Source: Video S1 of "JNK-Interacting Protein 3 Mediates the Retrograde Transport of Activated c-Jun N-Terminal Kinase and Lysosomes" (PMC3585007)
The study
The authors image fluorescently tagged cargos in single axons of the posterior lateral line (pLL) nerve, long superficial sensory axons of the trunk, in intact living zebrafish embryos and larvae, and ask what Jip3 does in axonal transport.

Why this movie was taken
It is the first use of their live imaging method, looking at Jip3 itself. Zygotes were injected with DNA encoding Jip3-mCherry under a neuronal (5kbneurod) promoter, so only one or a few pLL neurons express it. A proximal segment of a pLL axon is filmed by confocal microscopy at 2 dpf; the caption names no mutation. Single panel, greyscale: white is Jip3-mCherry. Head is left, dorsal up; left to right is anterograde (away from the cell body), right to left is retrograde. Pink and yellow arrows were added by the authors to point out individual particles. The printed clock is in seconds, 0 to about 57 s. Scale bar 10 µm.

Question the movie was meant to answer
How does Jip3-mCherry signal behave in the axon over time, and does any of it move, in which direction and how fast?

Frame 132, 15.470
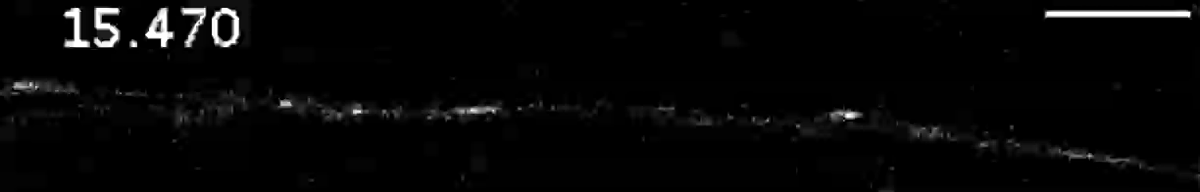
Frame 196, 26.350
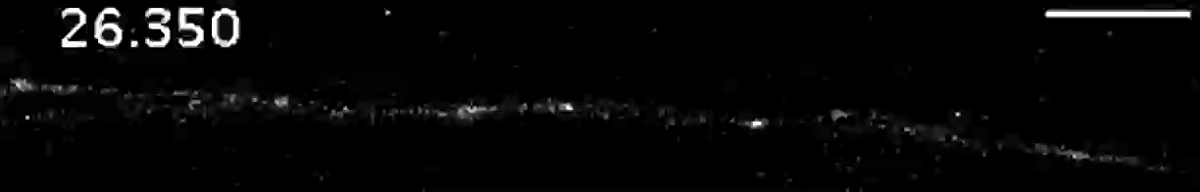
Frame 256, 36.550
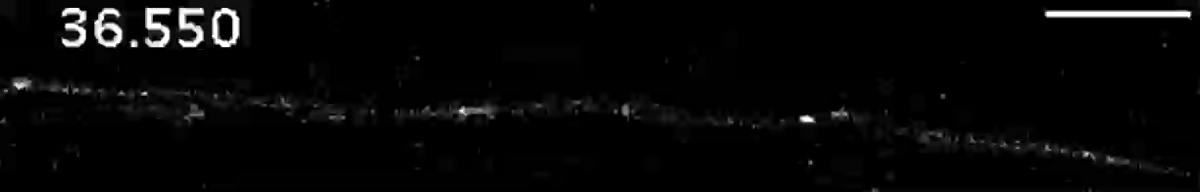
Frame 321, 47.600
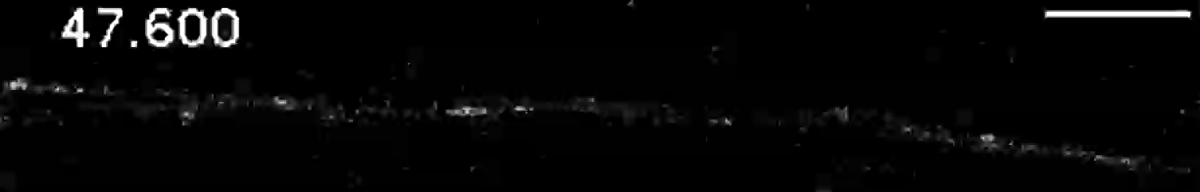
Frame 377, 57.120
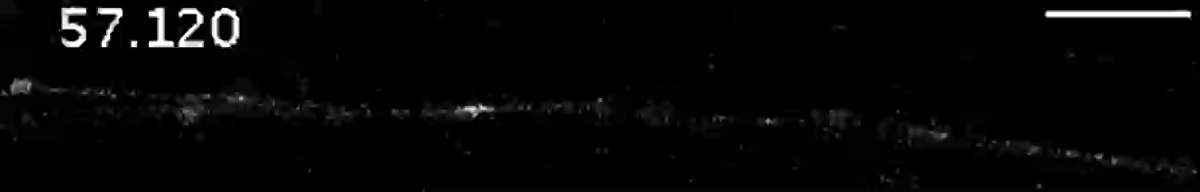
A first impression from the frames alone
Opposing carriers stall close together, merge, move outward as one and then separate. Seen: both carriers hesitate about 1.5 µm apart near 30.5 s, appear as one elongated bright spot at 31.45 s, and are two spots again at 33.32 s, each then continuing its own way. The notes measure about 1.5 µm of joint outward movement and about 1 µm of backward displacement of the inward carrier. Inference: simple passing on separate microtubules would not need the inward carrier to be carried backward. Transient tethering, shared motors or a collision on one track could explain it, and Jip3, which can dimerise and bind motors, could be the link.

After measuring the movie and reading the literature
Inward carrier moves backward while meeting outward one
In one meeting in a living fish axon, two particles heading in opposite directions paused near each other, the inward one moved outward by about 1 to 1.7 µm alongside its partner, and then both went on their way; a brief attachment or a chance reversal would each explain it.

No movie here can test whether carriers attach, or whether Jip3 links them. What can be established is what happened in one meeting.

A carrier driven inward should not move outward when it passes another unless something reverses it. In this Jip3-mCherry axon one did. Kymographs and two-spot fits show both carriers pausing 1.3-1.8 µm apart at frames 218-223. The outward carrier restarts, the inward one turns and moves outward too, and for about half a second (frames 230-232) the pair cannot be told from one spot. By frame 233 they are two again and the inward carrier resumes its course. Its outward shift is 0.84 µm from resolved frames alone, about 1.7 µm at the fitted extreme. Synthetic straight or pausing crossings on real noise never reproduce this. The observation is real, although "as one" is brief and the gap was closing for most of the joint movement.

Is it coupling? The first reader argued that simple passing would not carry the inward carrier backward. True, but the same carrier later reversed by about 3 µm, faster, with no visible partner, so it can reverse by itself. A second reversal landing in this window has a chance of roughly 8%, from a single event. The outward carrier paused four other times without a partner, and here beside a faint stationary feature. The reversal began over 1 µm before contact, against simple pushing, and the paths were laterally offset by about 0.2 µm at one stretch, which might mean separate tracks.

In favour, the outward run ends as the carriers part. In JNK3-mEos movie S6, an outward carrier reaches a bright inward one, is displaced inward beside it by about 1.5 µm over about 8 s, and escapes outward. But clear backward steps occur in only 3 of about 14 opposing crossings in four movies, and in 1 of about 5 with the Jip3 label (main 1 of 2, S8 0 of 3). Fig 1M adds a straight one. These counts are small, mostly by eye and not blind.

Intensities favour crossing over bounce. The inward carrier left dimmer but was already dimming, so exchange cannot be claimed.

The paper very probably shows this encounter before and after crossing (Fig 1L), without the joint phase or comment. The nearest paper I opened reports head-on collision, reversal and trailing cargos in cultured cells (PMC10645962); brief hauling in an axon in vivo would be the new part. I hold coupling and chance reversal about equal.

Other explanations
1. Coincident self-reversal of a bidirectional carrier, about 0.45. For: the larger partner-free reversal at frames 333-343; most opposing crossings elsewhere are straight; a random 12-frame window overlaps that other reversal with probability about 0.08, estimated from only one event. Against: the turn back coincides with parting.
2. Local roadblock or microtubule end near x=665-690 pauses both (overlaps with 1). For: a faint stationary feature at x=662-670 (background 15.8 against about 9 nearby), where the outward carrier stopped; that carrier also paused at x=247, 332, 448 and 922 without an opposing partner. Against: does not by itself give joint outward motion.
3. Bounce, each carrier reversing without crossing, about 0.07. Needs intensities to swap (836 to 394, 584 to 926), so disfavoured.
4. Artefact, below 0.03. Stationary spots at x=285 and 840 do not shift at the event; injection excludes straight or pausing crossings.
5. Exchange of material: inward carrier down about 33%, outward up about 11%, but the inward one was already dimming before contact (687 to 585) and focus is uncontrolled. Cannot tell.

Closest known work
Nearest, PMC10645962 (opened): label-free imaging in COS-7 cells reports a head-on collision with an oppositely moving cargo that reversed a cargo's direction, and linked cargos in which one passively trails the other. Same: encounter-linked reversal and trailing. Left as new: a possible brief haul and release between opposing carriers in an axon of a living vertebrate, one event here.
PMC6823667 (opened): review of crowding in neurons, citing Che et al. 2016 (PMC4695265; tried, not in the open collection), whose title states that axonal cargos slow when crossing stationary organelles. Differs: stationary partner.
PMC7873188 (opened): synaptic vesicle precursors pause and sometimes reverse at microtubule ends; the ordinary alternative.
PMC10662051 (abstract only): opposing motors on a vesicle give runs, pauses and reversals without regulators.
PMC4674899 and PMC6890474 (abstracts only): an elastic tether stalls axonal endosomes; RNA granules hitchhike on lysosomes.

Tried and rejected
Tracking artefact: rejected by injection. Held frames: only frames 1-40. Material transfer: not clean. Lateral position: offsets of 0 to about 3 px at shared x, the inward carrier usually lower; weakly against one shared track, not decisive. A rule that every opposing crossing alters motion: rejected. In S10, 6 of 7 tracked crossings had no backward step on either carrier. The seventh (A4 x R2) slowed (1.1 against 3.7 px/frame) with only 0.25 µm outward, about one pixel, so not counted; the eighth (A4 x R3, where the A4 track ends at the meeting) kinked outward about 0.9 µm, and other S10 inward carriers also stall with no partner in view. The second crossing in the main movie (faint inward carrier, about frame 320) is too dim to track through but shows no obvious outward step. In S8 an inward Jip3 carrier already paused near x=355 is passed at frame 210 with no displacement above noise; its other crossings look straight.

